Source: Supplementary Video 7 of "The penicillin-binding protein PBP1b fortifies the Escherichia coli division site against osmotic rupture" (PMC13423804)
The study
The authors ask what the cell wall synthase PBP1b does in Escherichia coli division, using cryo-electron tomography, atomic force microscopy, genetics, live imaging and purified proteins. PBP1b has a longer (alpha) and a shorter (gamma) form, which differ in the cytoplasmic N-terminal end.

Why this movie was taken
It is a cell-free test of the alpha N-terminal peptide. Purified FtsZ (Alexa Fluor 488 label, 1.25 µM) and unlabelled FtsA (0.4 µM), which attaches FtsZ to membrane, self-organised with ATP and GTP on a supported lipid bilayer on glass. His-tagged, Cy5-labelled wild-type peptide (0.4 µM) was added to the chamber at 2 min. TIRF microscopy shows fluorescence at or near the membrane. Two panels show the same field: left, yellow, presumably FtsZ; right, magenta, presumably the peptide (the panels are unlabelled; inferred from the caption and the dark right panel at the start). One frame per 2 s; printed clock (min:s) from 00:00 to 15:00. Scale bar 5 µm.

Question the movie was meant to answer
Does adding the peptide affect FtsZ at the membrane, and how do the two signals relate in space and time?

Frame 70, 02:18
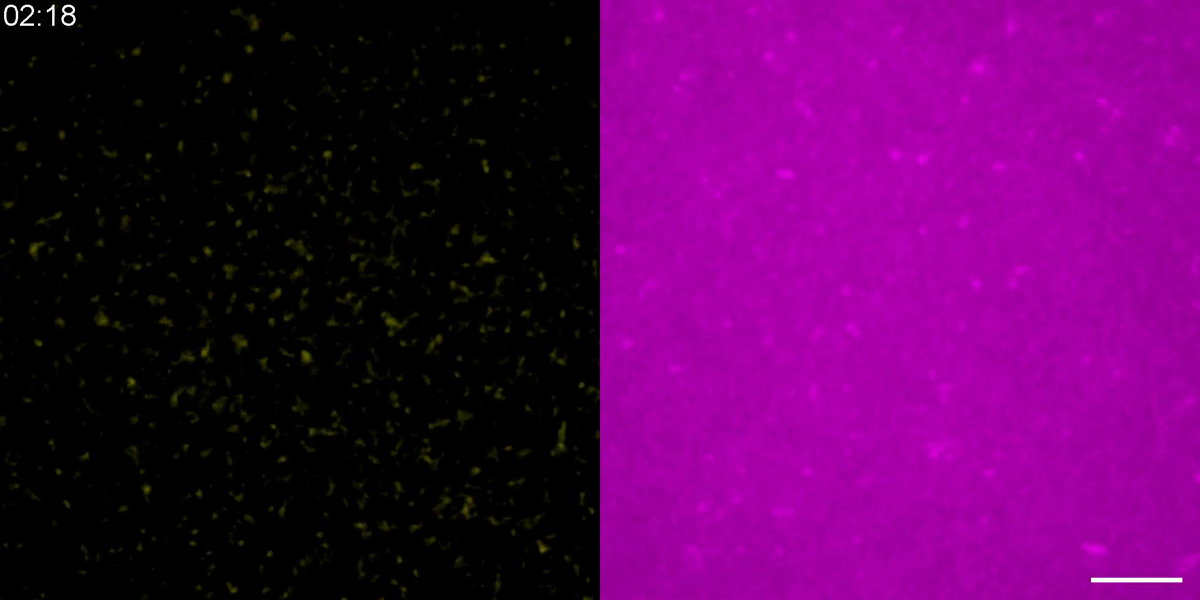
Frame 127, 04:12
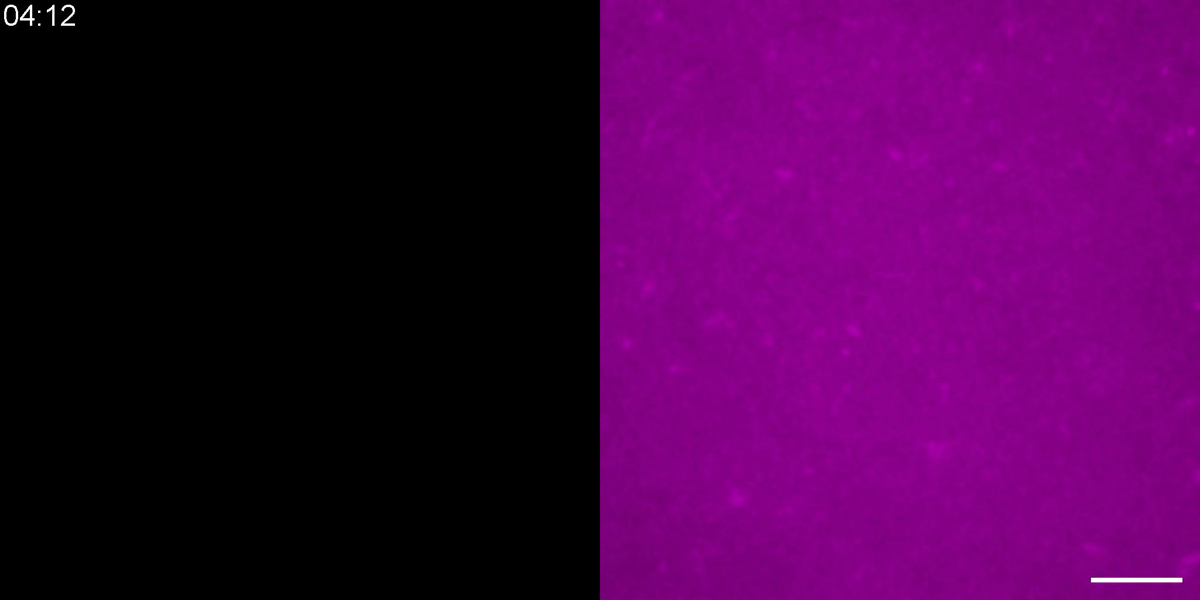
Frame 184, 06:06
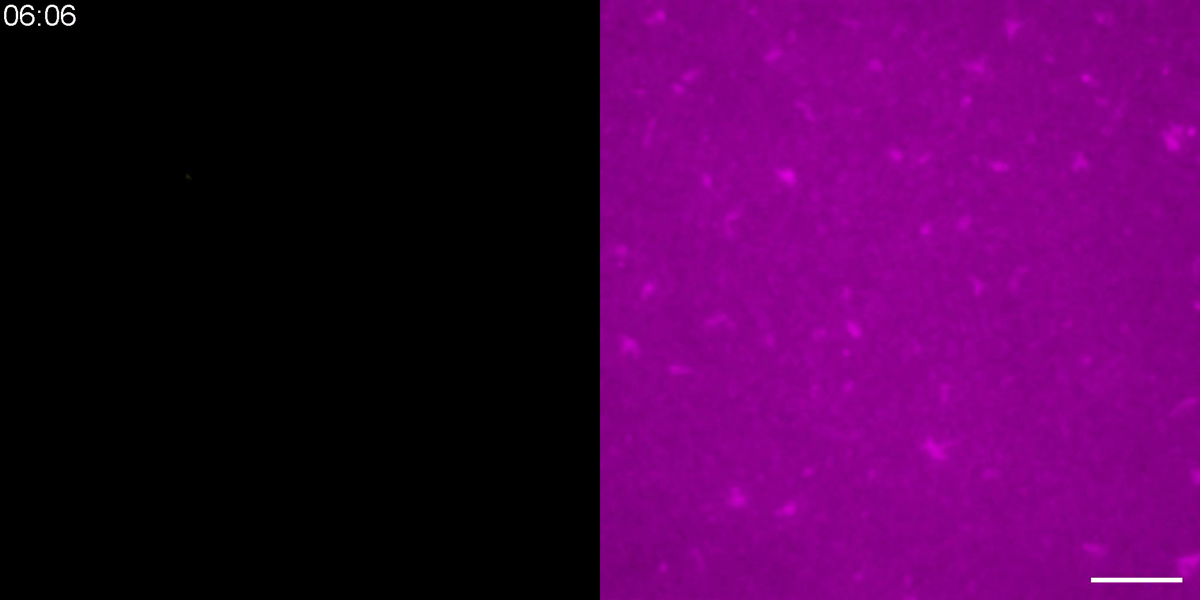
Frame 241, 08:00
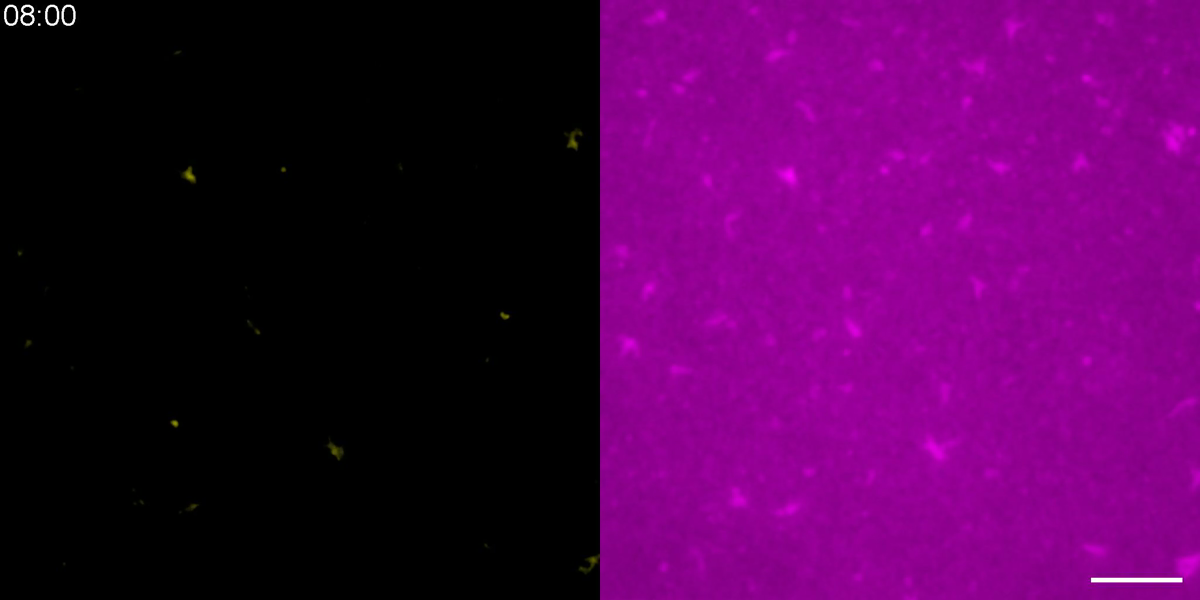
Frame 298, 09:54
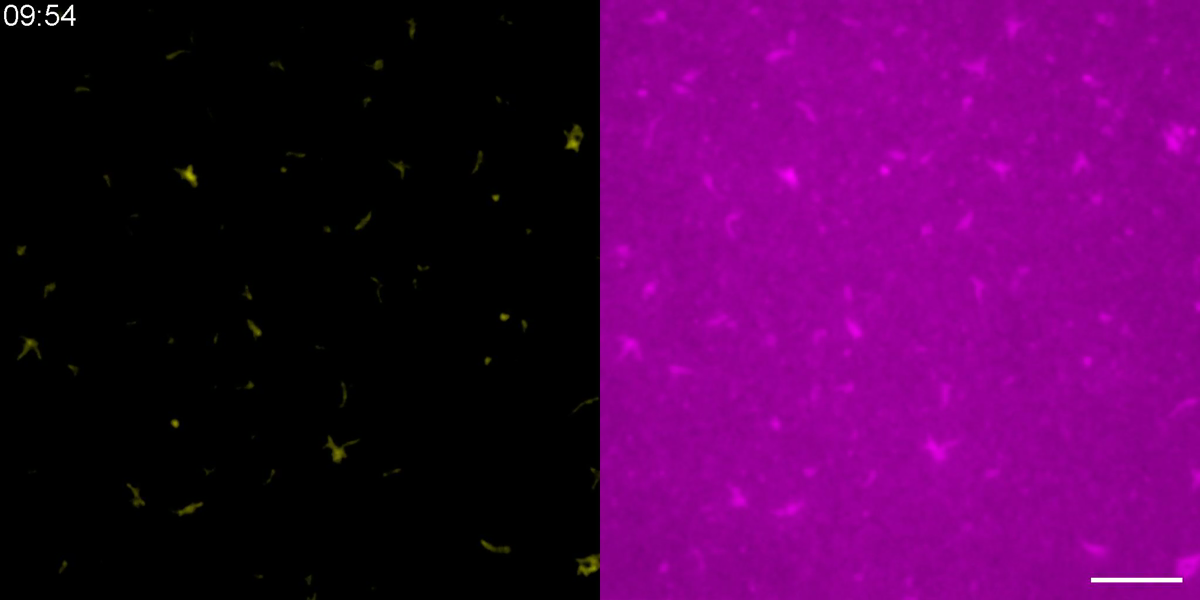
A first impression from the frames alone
Sites marked by peptide within seconds of its arrival become FtsZ assembly sites minutes later. Frames: several peptide spots at 02:18 occupy the same places as clusters at 04:12 and 06:06, and most of those later carry FtsZ patches, some of the brightest among them. FtsZ becomes visible there only after about 06:00, and the spots did not favour the brightest FtsZ fragments at 02:18. Inference: these may be stable nucleation sites, made by peptide with FtsA, by FtsZ below the cutoff or by bilayer defects, that set where FtsZ returns. The movie alone cannot separate seeding from decoration of hidden FtsZ.

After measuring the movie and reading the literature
Early peptide spots mark where FtsZ later shows
In one movie, after a cell wall synthase peptide stripped the division protein FtsZ from an artificial membrane, 32 of the 34 strongest peptide spots formed within 20 seconds carried FtsZ 12 minutes later, although those spots were not rich in FtsZ while they formed.

What could not be tested comes first. FtsZ is clipped to black from about 02:30 to 06:00, FtsA carries no label, and there is one wild-type movie. So the cause of what follows is open.

FtsZ is held on this artificial membrane by FtsA, and the PBP1b peptide strips it off. The first reader saw that peptide spots present seconds after arrival seemed to become the places where FtsZ came back. In this one field that is real: 32 of the 34 strongest early spots carried FtsZ at the end, where shifted copies gave 3.3 on average and never more than 10. Middling spots did so in 8 of 18 and weak ones in 8 of 35, no better than chance. Of the brighter late FtsZ patches 25 of 26 lay on an early spot, but only 12 of 28 dimmer ones. Among late spots of equal peptide brightness, the early-marked ones still carried FtsZ more often.

The strong spots were not surviving FtsZ when they formed. They were ordinary in FtsZ before addition and at 02:14, and at the 28th percentile at 02:16. Weak spots stood at the 89th percentile, so the test can see overlap. There are thus two early peptide populations: one on the dying FtsZ network, which the paper reports, and a fixed one, which it does not.

Whether the fixed spots seed FtsZ is unsettled. In favour, FtsZ kept rising at 44 of 53 sites after peptide had levelled off. Against, peptide at the spots fell to a third and regrew, and hidden FtsZ may have driven that regrowth. In the published Fig. 5c the two clearest FtsZ remnants at 30 s appear to sit on peptide. Twelve of 52 spots never showed FtsZ.

R6E peptide also makes lasting spots, so spots alone may be aggregates or dense His-tag patches. FtsZ was not enriched at 33 R6E spots, and a wild-type-sized excess would have been detected at z 7. That speaks against FtsZ sticking to any peptide lump, with the caveat that the R6E membrane was never cleared of FtsZ.

The paper plots a partial FtsZ recovery but not where it occurs. The nearest outside work read, on the FtsN peptide, shows peptide following FtsZ rather than preceding it.

My reading is fixed peptide-rich patches that later hold or gather FtsZ (0.5), with a specific peptide-FtsA seed at about 0.2. Unclipped FtsZ and labelled FtsA would decide.

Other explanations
1. FtsZ/FtsA remnants or hidden regrowing FtsZ decorated by peptide (0.3). For: FtsZ clipped; peptide coats FtsZ early (0.64 at 02:16); Fig. 5d never falls below about 0.2; in Fig. 5c, another view, the two clearest FtsZ remnants at 30 s seem by eye to sit on peptide signal (2 of 2), though the brightest peptide spot at right has none. Against: strong spots are at the 28th FtsZ percentile at 02:16. Remnants as the origin at 02:16-02:18 are disfavoured; hidden FtsZ from 02:30 to 06:00 is not excluded.
2. Bilayer defects already there (0.15). For: fixed places. Against: no FtsZ excess or deficit at strong spots beforehand and little peptide contrast at 02:14. FtsZ-neutral defects are not excluded. A static texture shared by pre-addition FtsZ and early peptide (0.5) gives no peak for late FtsZ.
3. Peptide lumps trapping FtsZ whatever the sequence (within the 0.3 above). Against: in R6E, FtsZ contrast is z -1.5 at 33 spots and -3.6 at the 9 strongest, i.e. lower, not higher. Spiking in 30 units, about the wild-type late contrast (29), would give z 7; 15 units gives z 3. Caveat: display scale differs, and the dense network there may not behave like a cleared membrane.
4. Spectral bleed-through (0.03). Against: bright late peptide spots with contrast 43, 40 and 34 have FtsZ 1, 0 and 0.
5. Drift, focus, coincidence (0.02): excluded by registration, width and translations.

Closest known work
Nearest outside the source: PMC9098913 (opened, passages). Same: His-tagged cytoplasmic peptide (FtsN) on NTA bilayers with FtsA and FtsZ, by TIRF; peptide follows treadmilling FtsZ. Differs: in the passages read there is no FtsZ stripping and no fixed peptide spot preceding FtsZ.
PMC13423804 (source, opened): same movie, early overlap and FtsZ loss. What is left as new: the early fixed spots predict, in one field, where FtsZ is later seen.
PMC7613929 (opened, passages): FtsN peptide drives FtsA double filaments, a precedent for a peptide-FtsA assembly, not for FtsZ return.
PMC9262947 (opened, keyword passages): Min waves pattern FtsA-FtsZ; no pre-marked return sites in those passages.
PMC5508204, PMC5979038, PMC6917738, PMC6269477: abstract openings only. Seven searches.

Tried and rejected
Pre-addition FtsZ correlates 0.5 with early peptide at the stage-shift vector, which first suggested pre-existing sites; late FtsZ shows no such peak and strong spots no excess. A small off-register peak between fading and late FtsZ (0.09; 0.06 with clipped intensities) is not at the registered vector; its cause is unexplained and I treated it as chance. Defocus as cause of the peptide dip: rejected by width. FtsZ onset as proof of order: dropped, since the cutoff sets onset. A first comparison of marked and unmarked late spots (93% vs 23%) was confounded by peptide brightness and replaced by the matched one.

